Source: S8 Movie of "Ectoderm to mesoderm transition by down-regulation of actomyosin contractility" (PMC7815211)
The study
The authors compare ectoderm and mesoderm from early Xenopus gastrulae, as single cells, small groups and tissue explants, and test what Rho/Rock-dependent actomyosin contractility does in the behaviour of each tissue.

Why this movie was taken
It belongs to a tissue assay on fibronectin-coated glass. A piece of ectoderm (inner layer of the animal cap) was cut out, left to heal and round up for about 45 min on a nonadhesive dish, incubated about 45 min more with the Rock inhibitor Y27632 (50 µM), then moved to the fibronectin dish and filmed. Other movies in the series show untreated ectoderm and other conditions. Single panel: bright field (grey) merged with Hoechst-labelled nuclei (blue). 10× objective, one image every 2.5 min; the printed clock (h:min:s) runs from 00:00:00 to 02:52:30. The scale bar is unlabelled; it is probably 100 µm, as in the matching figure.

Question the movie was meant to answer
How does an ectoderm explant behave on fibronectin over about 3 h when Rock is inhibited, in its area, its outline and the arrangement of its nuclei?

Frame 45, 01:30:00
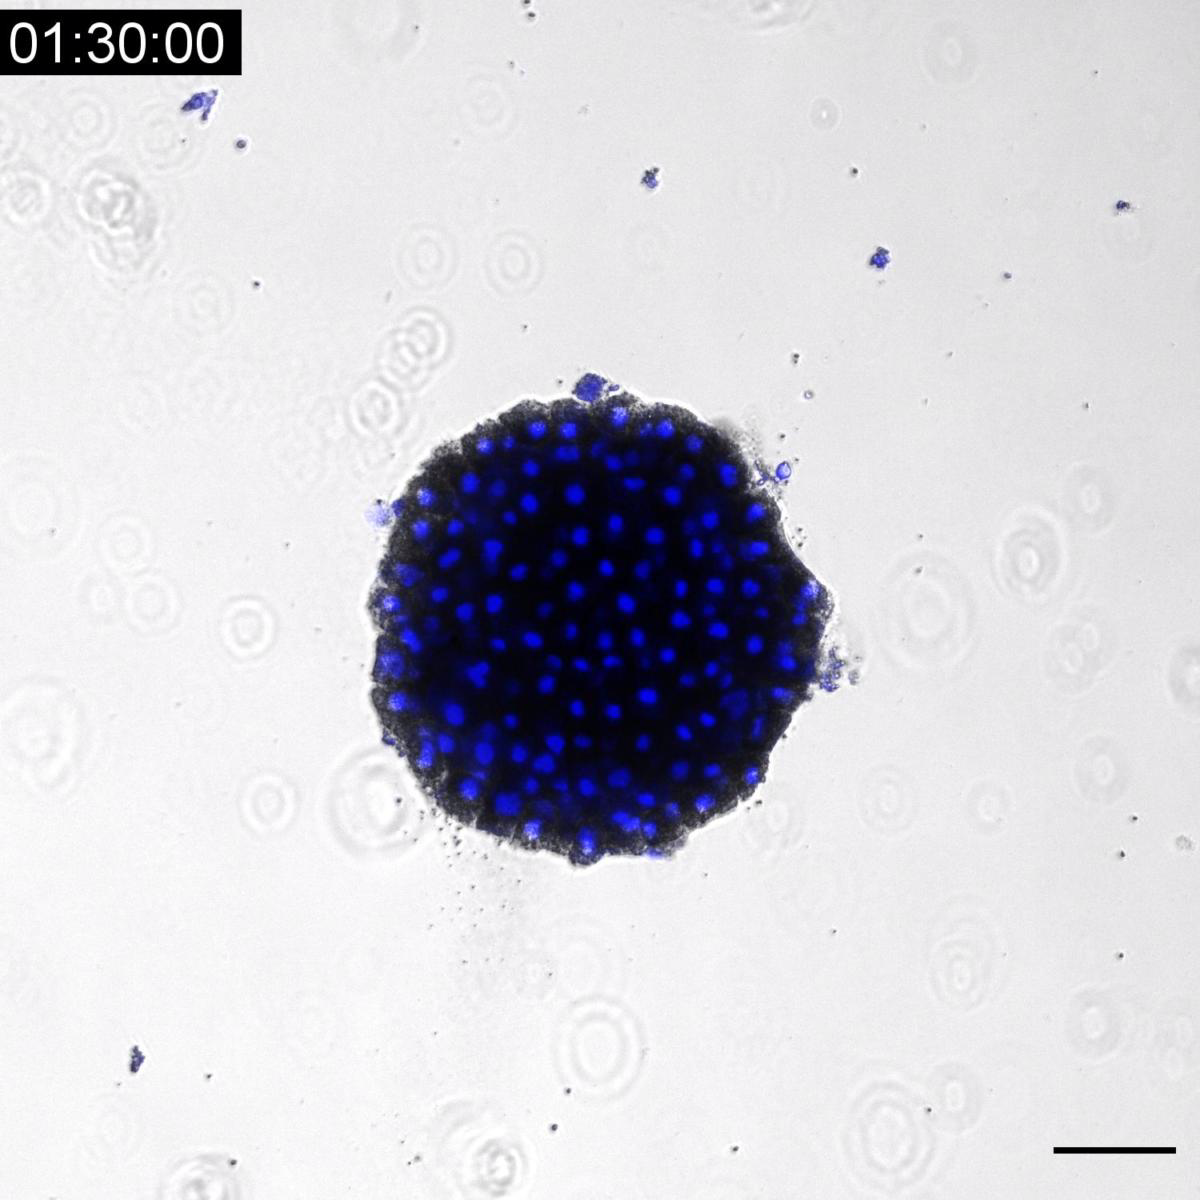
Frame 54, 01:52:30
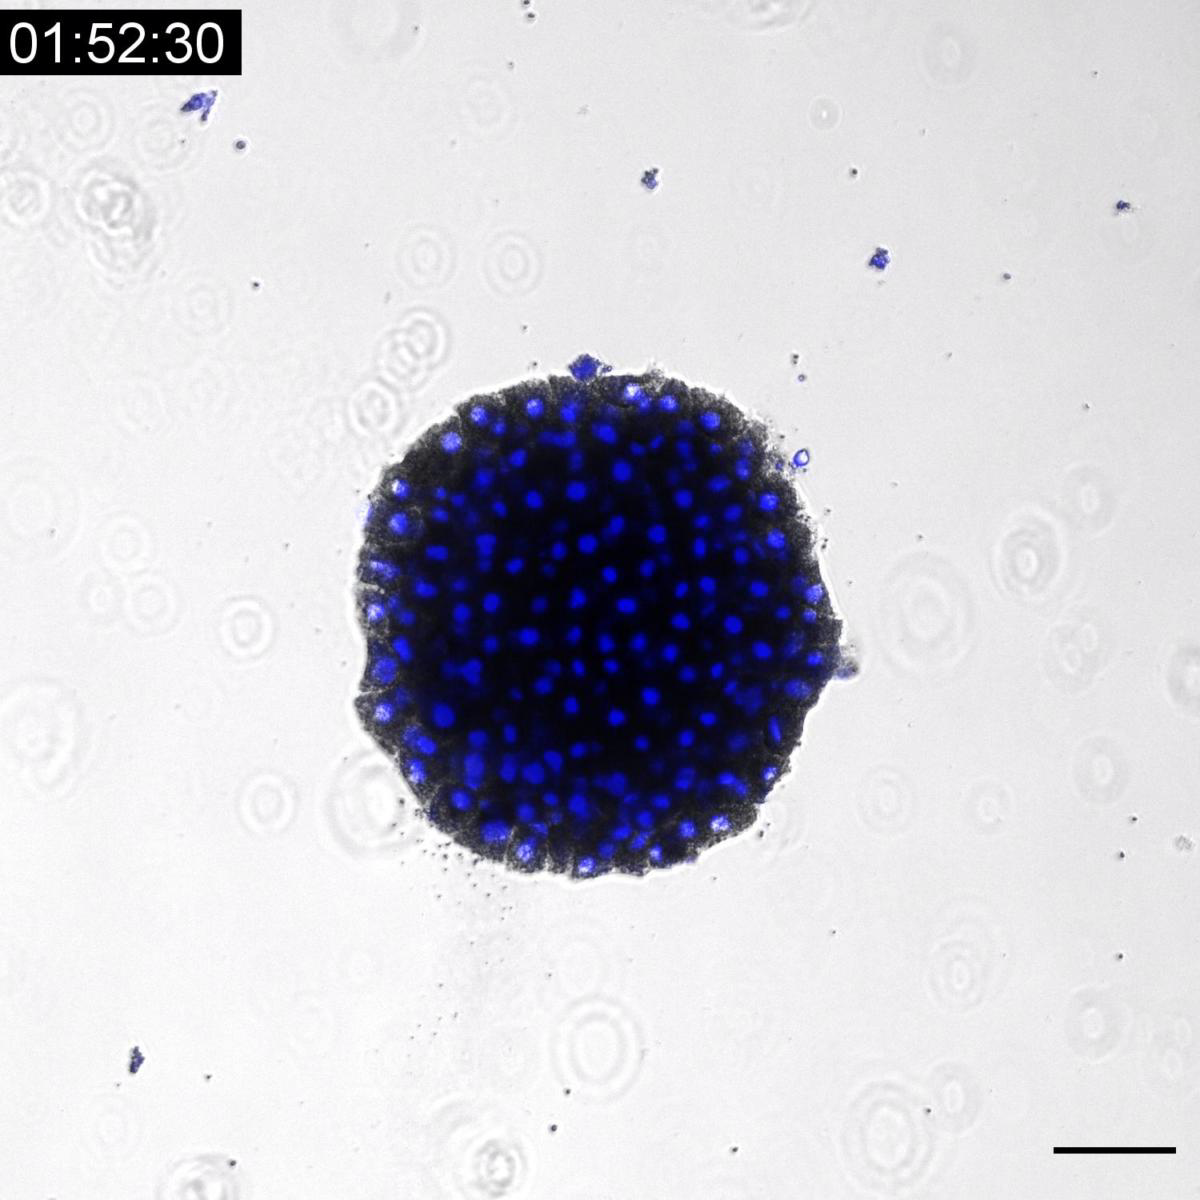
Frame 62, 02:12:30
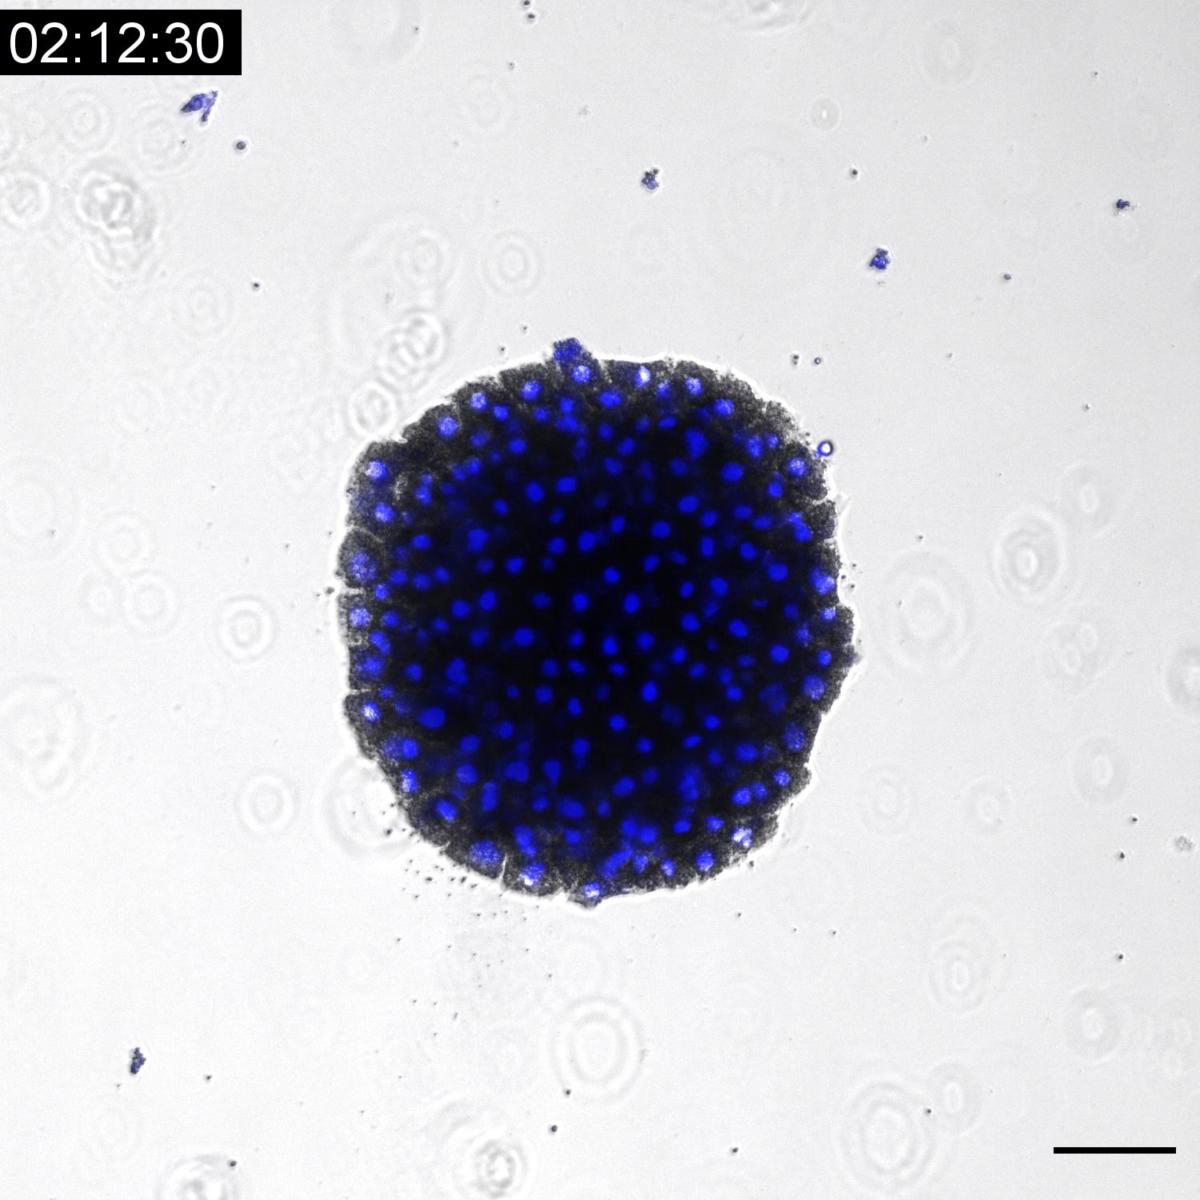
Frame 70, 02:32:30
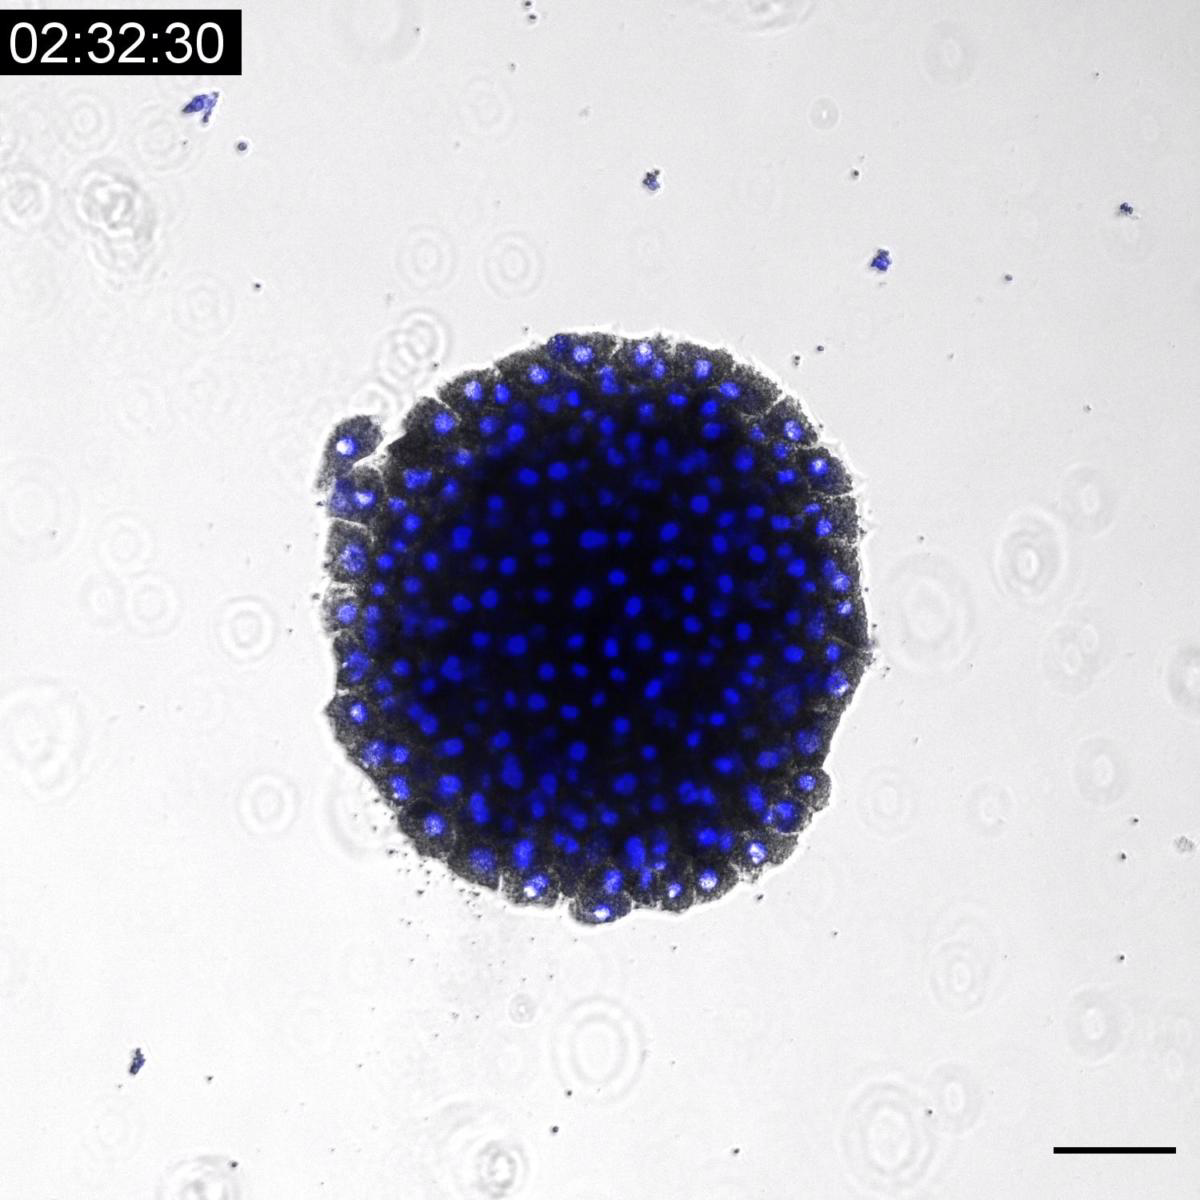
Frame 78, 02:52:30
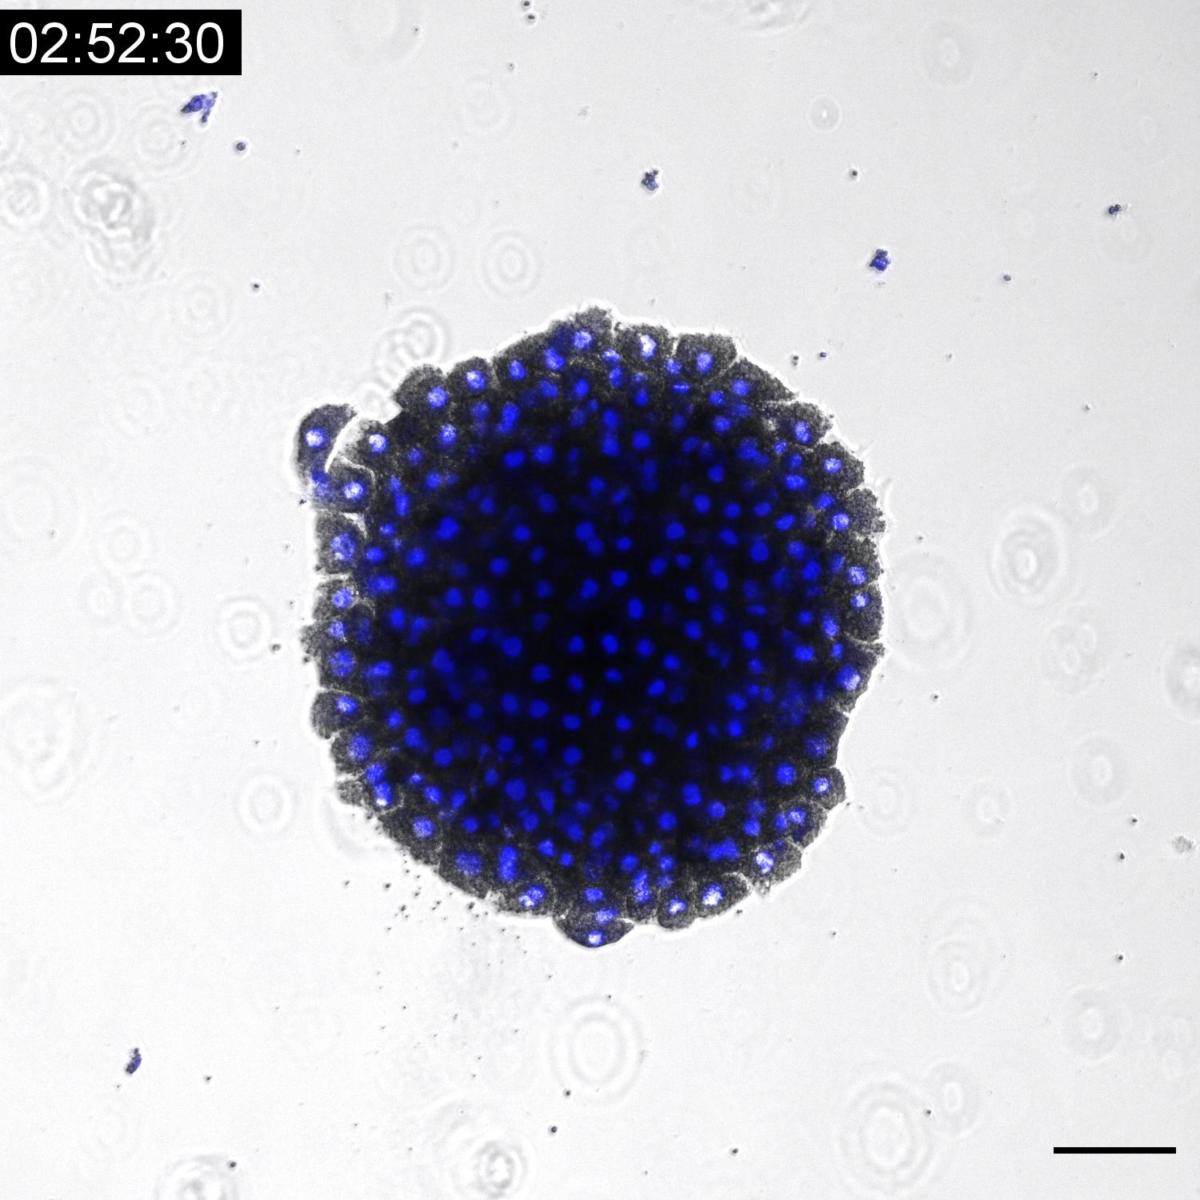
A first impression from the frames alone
Some clefts appear widest at their inner ends, as if rim contacts fail first at cell corners. Seen: the upper-left pocket appears as an enclosed pale space behind a rim cell (about 02:07) before it joins the edge notch (02:25-02:27:30). Later, on the left flank, several bright spaces lie at the inner ends of radial clefts (about 02:32-02:52). Inference: the tissue may fail at multicellular corners and tear outward, instead of only peeling inward from the free edge. That would make corner adhesion the weak point when Rock is inhibited. The notes describe cleft widening but not its direction.

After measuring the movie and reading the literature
One rim gap opened from inside first
In a spreading frog ectoderm explant with Rock blocked, 1 of 11 measured gaps near the rim clearly opened behind the outermost cells before reaching the edge, while most began as ordinary notches at the outer edge.

A Rock-inhibited ectoderm explant spreads slowly on fibronectin, and late in the movie its outer cells begin to part from one another and from the row behind. The first reader saw gaps widest at their inner ends and proposed that contacts fail first at cell corners. Two tests this needs could not be run: there is no spreading, uninhibited ectoderm to compare, and no junction marker in this movie. The counts that could be made speak against a general rule.

Of 11 measured rim clefts in this explant, one opened clearly from inside, one probably, one is ambiguous, one has an edge notch plus a separate inner space, and seven began at the edge or stayed widest there.

The clear case is real. At the upper left, where two rim cells meet an inner cell, a faint bright spot is visible by frames 56-58. It grows from about 30 to 117 square micrometres by frame 66 while the middle of the contact towards the edge notch stays dark; notch and pocket join at frames 67-68. It carries little Hoechst signal and becomes a clear opening. But the edge notch deepens as well, so this contact fails from both ends.

The main left-flank cleft is wider outside at frames 58-62, and only from frame 66 is it wider inside, although a slight inner rise is present from the start. An inner-wide cleft in a late frame therefore does not show where it began.

Two of four other movies opened show interior openings. In Rock-inhibited mesoderm, a spot at the inner end of a contact becomes an enclosed hole and later breaks to the edge; another hole opens at a cell meeting point and heals. In one membrane-labelled ectoderm group, holes appear while outer contacts hold, yet the first lie along a two-cell contact, with a vertex opening only in the next frame. The control explant shows none in six sampled frames, but it hardly spreads.

The best reading is that traction by crawling rim cells opens edge notches and, less often, interior spaces, perhaps from normal interstitial gaps. Traction is inferred, and a connection to the edge out of focus cannot be excluded.

The paper calls this tissue highly cohesive; I found no account of these gaps in the passages read, though Figures 9B and 2C show them. S3 Fig was not opened. Spontaneous gaps at vertices are known in endothelium. This is a modest case of a known kind.

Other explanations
1. Existing interstitial spaces of gastrula tissue stretched and unroofed as the explant thins. For: such gaps are normal and A begins faint. Against: cannot alone explain detachment. About 45% as a contributor; overlaps with the best explanation.
2. All clefts start at the edge and lengthen inward. For: B and six others, and A has an edge notch too. Against: A's middle stays closed while its pocket grows. About 10% as the whole account.
3. Light focused at borders, or nuclei. Against for A: little blue, reaches background grey, becomes an open hole. About 5% for A, perhaps 40% for small left-flank spots.
4. The pocket connects to the edge above or below the focal plane. Cannot be excluded in single-plane bright field; about 25%.
5. Corner adhesion is specifically the weak point under Rock inhibition: about 10%; 7 of 11 clefts and S4's first holes are against it.
6. Retraction of an inner cell, as in S4 where a central cell draws back leaving fibres. About 25%; not separable at 10x.

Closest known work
Nearest opened: PMC6497229, passages read: endothelial monolayers open gaps spontaneously, preferentially at vertices of three or more cells rather than two-cell borders, in a model and HUVECs. Same: interior openings at cell meeting points. Differs: endothelium, no free spreading edge. What is left as new: one clear case in a spreading Xenopus explant of an interior pocket joining an edge notch.
PMC12448319 (opened): Xenopus gastrula tissue has non-adhesive interstitial gaps. Same tissue context; no spreading explant or tearing direction. It cites Barua 2017 on gaps in Xenopus ectoderm, not opened.
PMC5241865 (opened): contractile forces at tricellular contacts after EpCAM loss. Differs: local excess myosin activity, intestinal cells.
PMC11888364 (abstract only): Fimbrin, contractility and adhesion at tricellular junctions. PMC13469578 (abstract only): spontaneous holes in cell monolayers.
PMC7815211 (source): shows the image; direction of opening not found in the passages read.

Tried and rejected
First cleft survey used display-scaled coordinates, so paths missed the clefts; redone with corrected scale. Least-cost paths for cleft A at f56-58 ran through a nucleus or outside the tissue; replaced with straight lines. The automatic hole finder also picks up yolk platelets and nuclei and misses dim pockets (it finds the S8 pocket only at f66-68), so its counts in S9 and S12 are not used as rates; it does recover the large S12 hole. Three literature searches returned mostly unrelated papers.

